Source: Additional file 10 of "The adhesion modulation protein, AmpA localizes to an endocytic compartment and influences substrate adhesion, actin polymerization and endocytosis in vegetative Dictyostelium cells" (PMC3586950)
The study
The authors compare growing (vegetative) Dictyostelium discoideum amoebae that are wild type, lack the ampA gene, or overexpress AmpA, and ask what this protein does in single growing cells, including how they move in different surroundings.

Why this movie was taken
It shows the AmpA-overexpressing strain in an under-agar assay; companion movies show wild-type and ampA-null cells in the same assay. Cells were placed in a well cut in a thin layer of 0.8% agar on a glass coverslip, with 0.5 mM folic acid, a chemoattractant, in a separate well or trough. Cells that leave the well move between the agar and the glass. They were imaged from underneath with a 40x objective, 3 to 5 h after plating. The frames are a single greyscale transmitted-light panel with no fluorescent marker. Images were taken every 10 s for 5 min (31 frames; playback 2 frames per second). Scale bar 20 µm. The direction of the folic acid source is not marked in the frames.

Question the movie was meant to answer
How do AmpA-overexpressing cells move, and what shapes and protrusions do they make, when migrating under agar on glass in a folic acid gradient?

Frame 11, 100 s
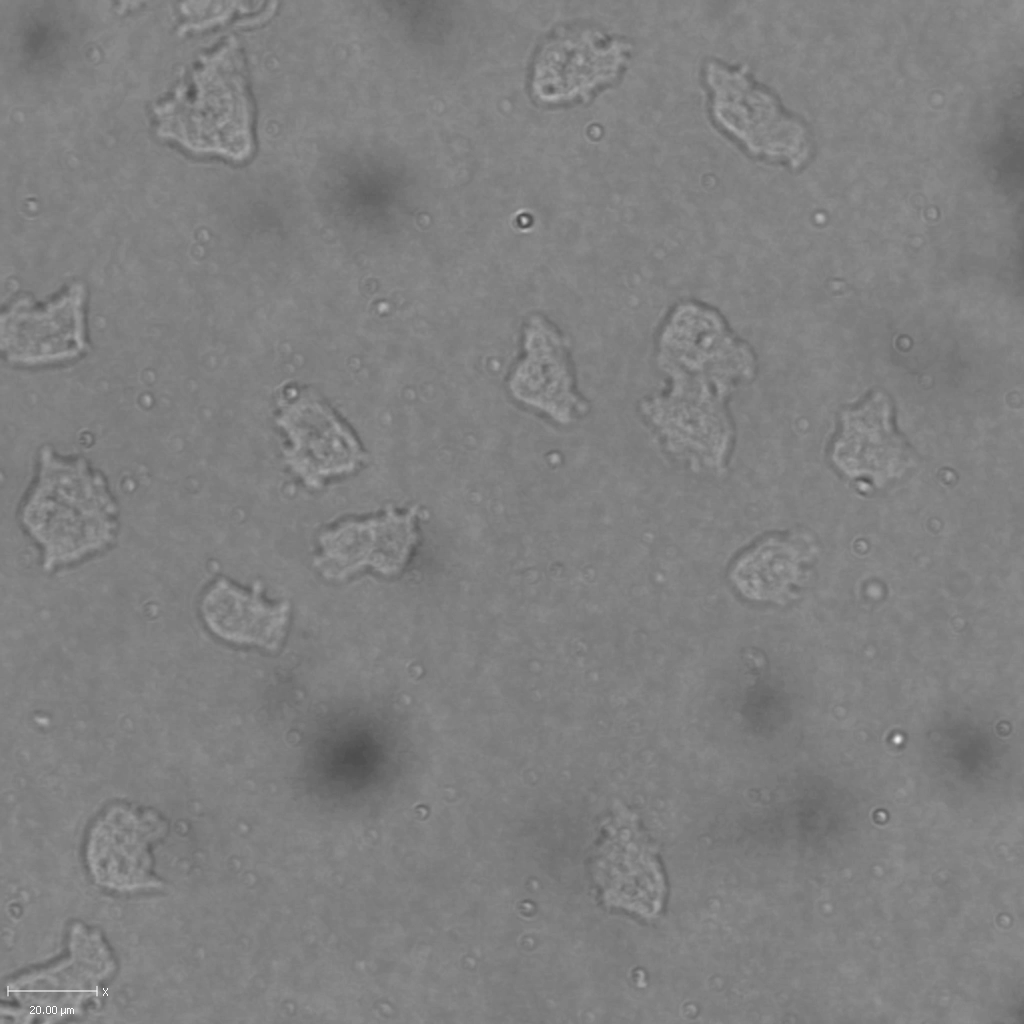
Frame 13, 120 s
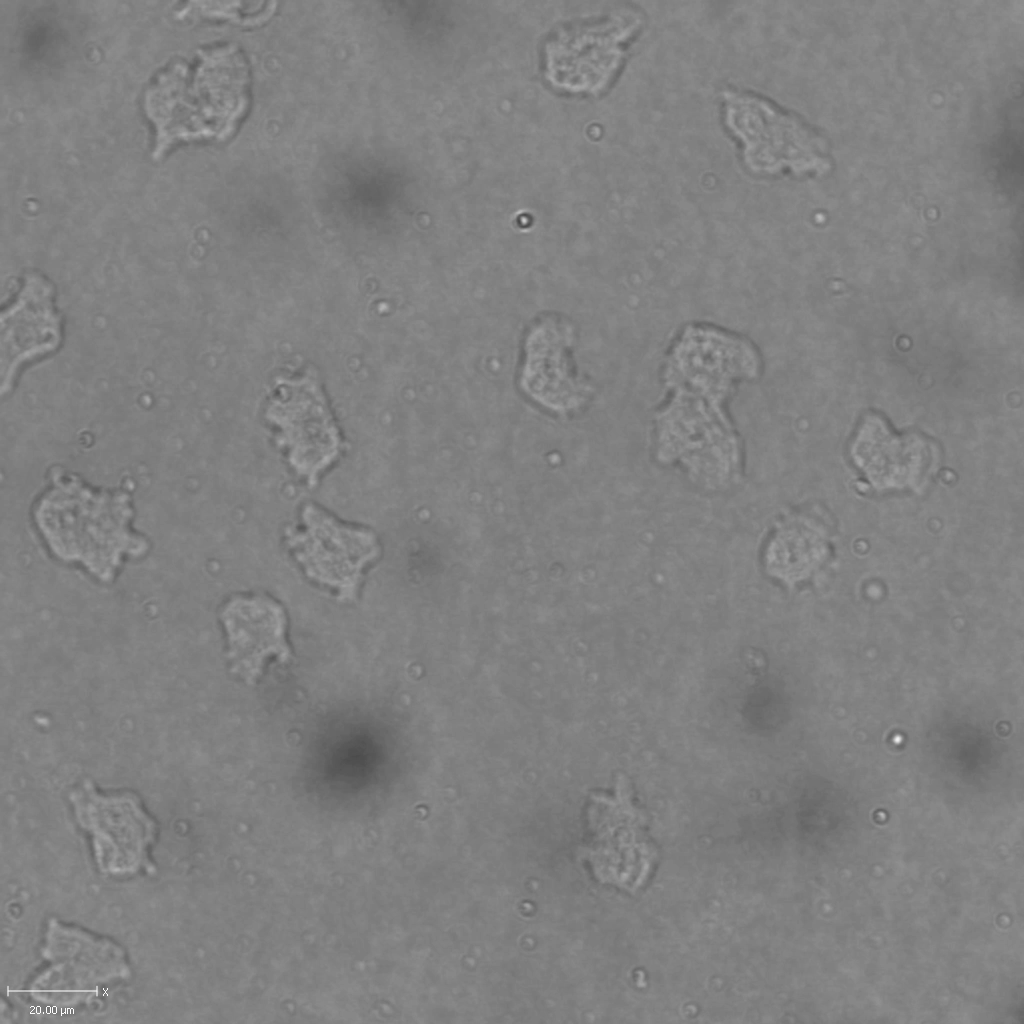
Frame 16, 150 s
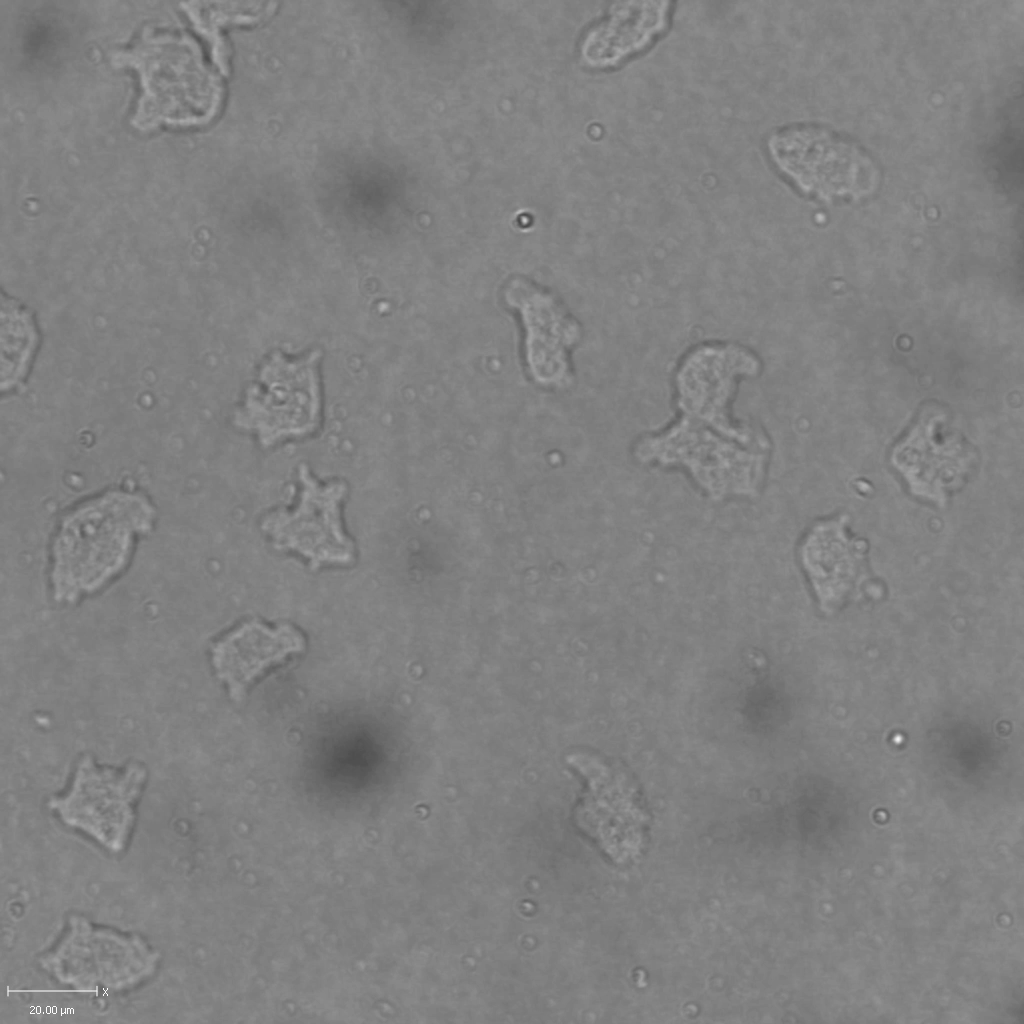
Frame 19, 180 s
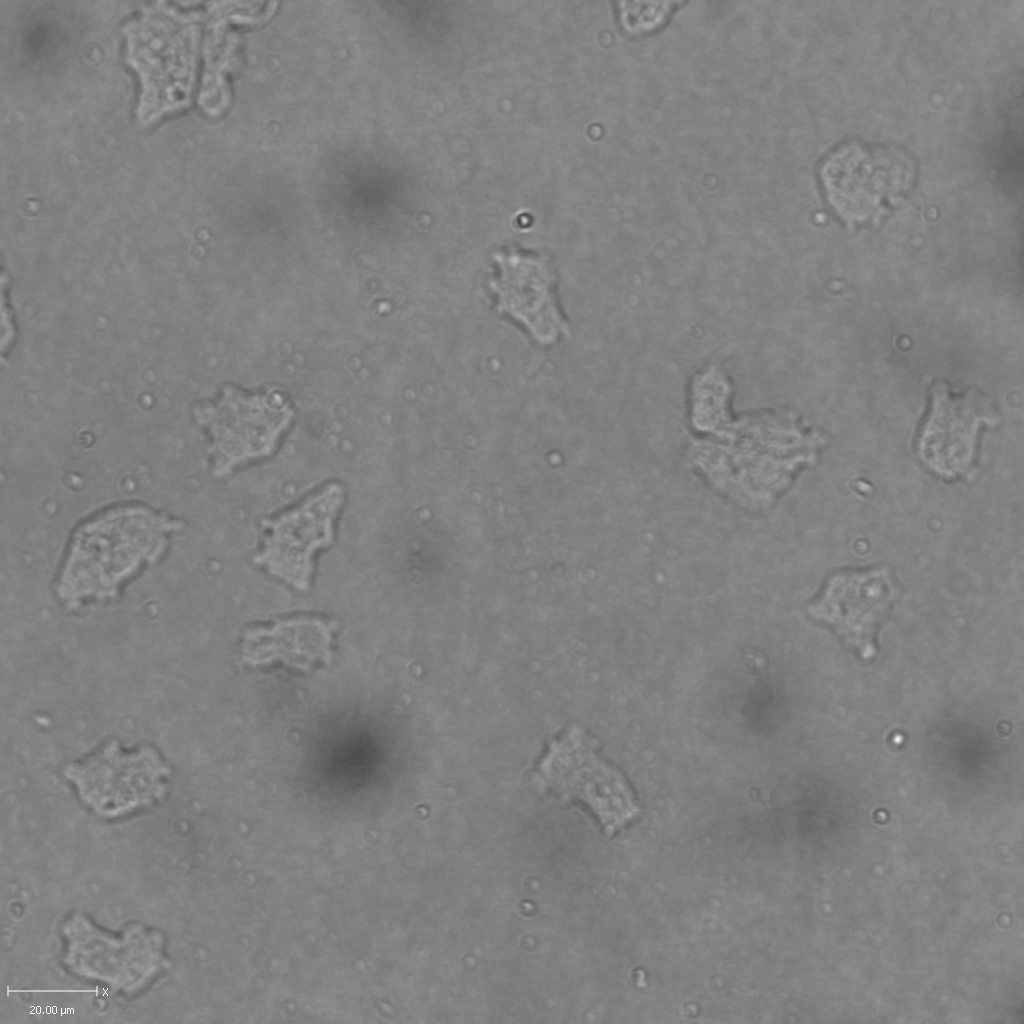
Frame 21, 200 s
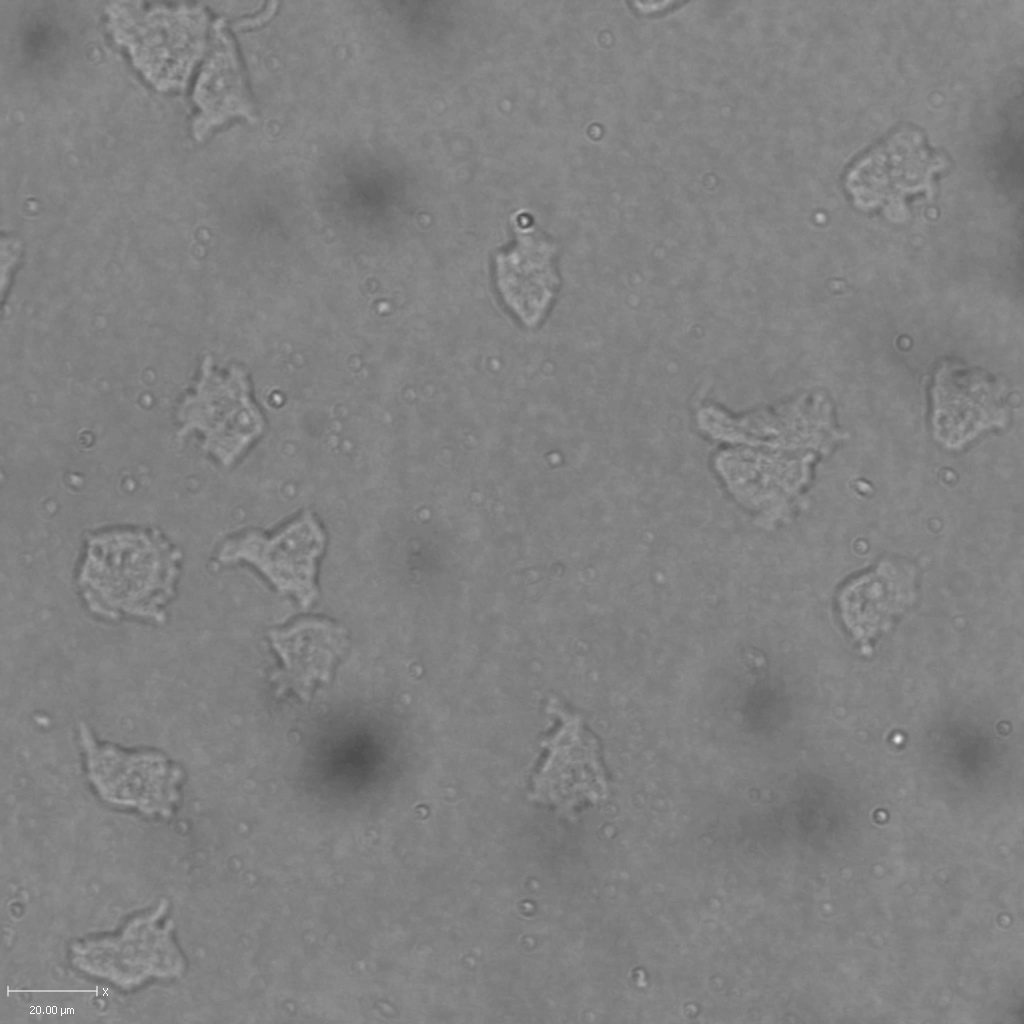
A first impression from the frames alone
Spikes and long arms repeatedly end on small resting particles. Several narrow protrusions appear to end on particles that were already resting there: the left cell's spike at 90 s, its neighbour's arm at 200 s, the left cell's free-margin arm at 260-270 s, and the upper cell's tail tip at 240-280 s. Most particles stay put, and the arms later shorten. Growing amoebae hunt particulate food, so cells might probe or catch on particles, with the taut, concave flanks showing tension toward those points. If so, some apparently random arms are shaped by local anchors. Particles are common in the field, so chance hits are a serious alternative.

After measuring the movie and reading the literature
Amoeba arms meet specks mostly by chance
Some arms of crawling amoebae do end on tiny specks on the glass, but long arms do so about as often as chance predicts in one five-minute movie, and arm tips on specks stay put no longer than other tips; only the sharpest corners show a small, possibly optical, surplus.

Two tests came first: do arm tips meet specks more than chance, and do specks hold tips? The decisive third, the same strain on particle-free or sparsely beaded glass, cannot be run from these files. One result is against my reading: the sharpest tips keep a small surplus on specks.

Individual contacts exist in three of four named cases. The field does not drift, and cell-free pixels give a map of fixed specks. They are unlikely to be optical dust, since companion movies do not share them and a cell moved one. Arms at 200 s and 260-270 s reach specks. The 90 s spike ends where there is none. The 240-280 s 'tail tip' is two events on two specks. The named contacts are short, and the specks hold their positions.

I detected 825 tips in 348 outlines. Shifting the speck map gave an apparent excess in this movie and in the ampA-null movie. The crops showed beads fused to cell outlines as false spikes. I therefore pasted the real speck images elsewhere and repeated the whole analysis. All tips then matched chance (46 versus 44; 32 versus 35 without the three merging beads). Long arms, the class the idea concerns, gave 10 versus 7 (p=0.22). Sharp tips gave 12 versus 6, above all 34 null runs; bead-cell halo fusion could cause this, but that is untested. Planting ten specks on long-arm tips was detected in 7 of 7 runs, with 2 of 7 false alarms when none were planted, so a strong targeting of long arms would have shown. In the ampA-null movie no class exceeded its null, though that null is wide.

Without the merging beads, tips on specks stayed put into the next frame in 7 of 30 cases (23%), others in 27%; an earlier hint of longer stays went away. Nearly speck-free fields had long arms at least as often, a rough comparison because strain, substrate or magnification differ.

One cell overran a bead, shifted it about 3.7 µm and left it. This fits published chance encounters and non-specific adhesion with beads (PMC6364505), and release after attempted uptake (PMC3022777).

Figure 5, Additional file 7 and the passages and supplements read do not discuss arm-speck contact.

Conclusion: mostly coincidence (about 80%). Weak snagging of sharp corners is not excluded; its mechanism is untested.

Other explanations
1. Cells catch on, or are anchored by, particles (about 12% in any weak form). For: the sharp-tip surplus (12 vs 5.8); a trailing corner beside a bead at f26-29. Against: no longer tip persistence, no excess in the null mutant, named beads unmoved, short contacts.

2. Active probing or hunting of particles (about 3%). For: growing cells feed on particles. Against: no ingestion at any named site; the one clearly displaced bead was left behind; long-arm counts match the null.

3. Image or segmentation merging makes bead-tipped 'arms' (main source of the naive excess; may also explain the sharp residue, inference). For: crops in a check and the change from a check to 19 and from 22 to 36. Against as a full account: the arms at f21 and f27 are real and reach real specks.

4. Specks are dust on the optics. Against: no shared pattern with S8 or S9 at zero shift (|r| below 0.01), and one bead was moved by a cell.

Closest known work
PMC6364505 (passages opened), the nearest: vegetative Dictyostelium meet stationary microbeads by random motion and attach non-specifically; 24 of 44 contacts counted as success, in others the bead stayed and the cell left. Same: chance contact, occasional displacement. Differs: 15 µm added polystyrene beads, no test of arm-tip targeting. Left as new here: nothing firm; only the unexplained sharp-corner surplus.

PMC3022777 (passages opened): cells under thin agarose try to engulf budded yeast and release some. Same: contact then release. Differs: yeast, labelled actin, true phagocytic cups.

PMC3212573 (not opened, abstract seen): pseudopods adhere to substrate and let cells bypass obstacles. Differs: not small resting particles.

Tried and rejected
Naive shifted-map tests, positive in the main movie and in S9 (all 7.9% vs 5.4%, p=0.04; sharp 19.9% vs 5.6%); rejected because the mask bridges beads to cells and because the paste null removes the S9 excess. Naive persistence (p=0.13, 0.08, 0.016 for three particle sets); the hint vanished without the merging beads. Early segmentations too loose to catch the named spikes. Optical dust: negative at zero shift; a weak OE-KO correlation at a non-zero shift (r=0.08) was not followed up. The arm-frequency comparison with S8 and S4 is rough: magnification, strain, substrate and segmentation differ, and touching cells sometimes merge. Null runs are few (19-31 per test), and the S9 null is wide (51-125 hits), so S9 excludes only a large excess. Particle-free glass and sparse-bead tests asked for by the first reader cannot be run from these files.

